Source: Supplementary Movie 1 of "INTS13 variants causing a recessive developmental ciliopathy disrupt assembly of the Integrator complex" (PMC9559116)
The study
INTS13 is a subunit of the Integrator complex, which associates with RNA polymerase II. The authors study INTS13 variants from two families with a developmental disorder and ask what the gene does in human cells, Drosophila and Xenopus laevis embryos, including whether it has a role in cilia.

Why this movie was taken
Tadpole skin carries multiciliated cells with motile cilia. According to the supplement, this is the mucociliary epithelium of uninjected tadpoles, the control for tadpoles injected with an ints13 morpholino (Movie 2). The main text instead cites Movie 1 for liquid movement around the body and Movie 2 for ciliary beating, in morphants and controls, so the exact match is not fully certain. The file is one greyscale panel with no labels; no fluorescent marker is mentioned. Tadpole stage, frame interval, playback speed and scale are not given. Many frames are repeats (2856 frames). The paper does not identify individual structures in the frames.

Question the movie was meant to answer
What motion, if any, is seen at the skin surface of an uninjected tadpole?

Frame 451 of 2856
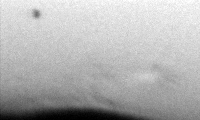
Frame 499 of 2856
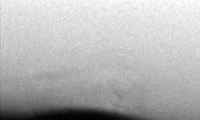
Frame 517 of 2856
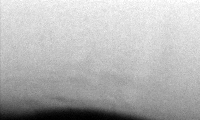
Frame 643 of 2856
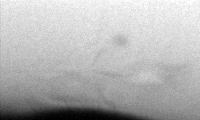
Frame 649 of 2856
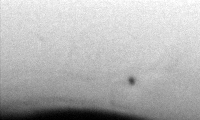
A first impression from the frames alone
Particles look streaked when the patch is absent and compact when it is present, hinting at when flow is fastest. In 896, 1009 and 1548 the particle is stretched parallel to the skin and no clear patch is present. In 451, 1369 and 2851 the particle is compact and the patch is visible. If stretching is motion during the exposure, fluid moves fastest when the bundle has lost its refractile shape, so the blank or arched phase could contain the fast effective stroke and the patch a slower part of the cycle. This would bear on the stroke phase, which the notes leave unreadable. The sample is small and 649 is an exception: a compact particle with no clear patch. Defocus or elongated debris could also explain the shapes.

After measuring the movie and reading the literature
Particle streaks do not time the ciliary stroke
Specks drifting past a beating tuft of tadpole cilia are sometimes smeared, but across the whole movie the smearing is not reliably tied to the moment of the beat, so it cannot tell when the flow is fastest.

Tadpole skin carries tufts of beating cilia that sweep water along the body. In this control movie one tuft beats in side view while dark specks drift past. The first reader saw that specks looked smeared when a bright patch in the tuft was missing and compact when it was present, and suggested that smearing marks the fast stroke.

The decisive tests would be a known exposure, round beads and many images per beat. None can be run here: each image advances about 160 degrees of the beat, possibly aliased. What can be tested came out against the proposal. Of 16 passages seen in both halves of the beat, streaks were longer with the patch absent in 8.

The contrast in the chosen frames is real: in image 1546 the speck is 4.5 times longer than wide with almost no patch, and in 451 it is nearly round with a bright patch. But over 103 measurements elongation against patch gives rho -0.17, p about 0.05, and -0.11 (p 0.14) without the named frames; streak length shows no dependence on phase. Streaks are 1.09 times longer in the patch-absent half, interval 0.92 to 1.54. A twofold effect would have been caught, a small one could be missed. Clear streaks occur with the patch present, as in 466 and 1841.

Why specks are elongated is not settled. Thirty-three of 35 long ones lie near horizontal, which suits motion blur. But my check that lengthening dims a speck also works for random pairs, streak axes do not follow apparent displacement, and longer streaks are broader, so focus or size contributes. Which passage a speck belongs to matters (p 0.008). Published side-view work on this tissue reports flow varying by less than 10% of its mean, which would explain a weak phase effect; I did not measure steadiness.

The tuft itself says more about the stroke. A tall dark band rises above it about 195 to 300 degrees after patch maximum, starting while the patch is absent: the region is dark in 108 of 171 images in that window against 117 of 401 outside, beyond all 552 time-shift controls. If the band is upright cilia, the blank phase probably holds part of the effective stroke. That identity is untested, as is the direction of time.

The morphant movie has no comparable specks. The source passages read and Fig. 7 report no particle or phase analysis. This is ordinary cilia-driven flow in one movie, and the streak clock is not reliable.

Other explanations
1. Streak length reports beat-phase flow speed, as proposed (about 12% for a modest real effect, under 1.5-fold). For: sign of the trend; y<60 subset p 0.021; in-focus rho -0.21, p 0.078. Against: 8 of 16 passages only, no effect on streak length or phase, none at y>=60 or in the second half, lost without the named frames.
2. Defocus or large, soft particles explain many elongated shapes (about 40% as a major contributor). For: length correlates with narrow width, rho 0.46; narrow width runs from 2.1 to 7.5 px. Against: the strongest streaks keep narrow widths near 2.6-3.6 px, and defocus alone does not predict a horizontal axis.
3. Elongated debris, possibly turned along the flow (about 15% as a major contributor). For: passage effect p 0.008; some particles stay elongated in successive images (1541, 1546). Against: most linked pairs change axis ratio, although the linking is itself uncertain.
4. Overlap or linking errors. For: the longest streak, image 1236, follows an image with two neighbouring particles (1231), and integrated darkness doubles, 806 to 1795. Explains single cases.
5. The dark upright band is lensing or shading by the bundle rather than cilia. Not excluded; 63 of 171 images in the window do not show it, and 117 of 401 outside do by the same sign test.

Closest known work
Nearest: PMC7616087 (opened; Fluid Mechanics of Mosaic Ciliated Tissues). Side views of X. laevis multiciliated cells with tracers at 2000 frames/s. Same: geometry, extended power stroke, compact recovery stroke near the skin, left-to-right flow, an active vortex at each bundle. It reports flow fluctuations below 10% of the mean, which agrees with the weak or absent phase dependence here. Differs: time-averaged velocimetry, no streak-by-phase test, and it says cilia in one cell are out of phase, whereas this bundle has one sharp frequency. Left as new: only a negative streak-by-phase test in one movie.
PMC3304323 (opened; artificial cilium): a tracer circles at the cilium's frequency plus net drift, so within-beat flow variation is known. Differs: single magnetic cilium.
PMC5510807 (opened): micro-beads over nasal cilia, tip positions before each stroke read by eye; steady flow component.
PMC5678121 (opened): OCT particle tracking over Xenopus skin, average speeds and vector field, no beat phase in the passages read.
PMC3555703 (opened): power and recovery stroke paths of rat ependymal cilia at 400 frames/s; no tracer flow in the passages read.

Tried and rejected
Amplitude-against-length test of motion blur: 11 of 13 pairs agree, but random pairs give an equal or stronger correlation, so dropped.
Constant integrated darkness within linked pairs: not better than random (p 0.12), and median ratio 1.27 rather than 1 as streaks lengthen.
Displacement against beat phase (42 pairs): R2 0.03, p 0.52; y<60 R2 0.05, p 0.61; links ambiguous at median 26 px steps, so not evidence either way.
Apparent back-and-forth motion (e.g. 1006-1021): not claimed, for the same reason.
Paired change in streak against change in phase: rho -0.23, p 0.15.
Phase fit at y>=60: p 0.009, peak -71 degrees, disagreeing with the y<60 peak of 154 degrees; cilia overlap these particles, so not relied on.
Rate of bundle change by phase peaks near patch onset, 320-360 degrees, not in the blank phase; this counts against a simple reading that the bundle moves fastest when blank, though it is dominated by the patch itself.

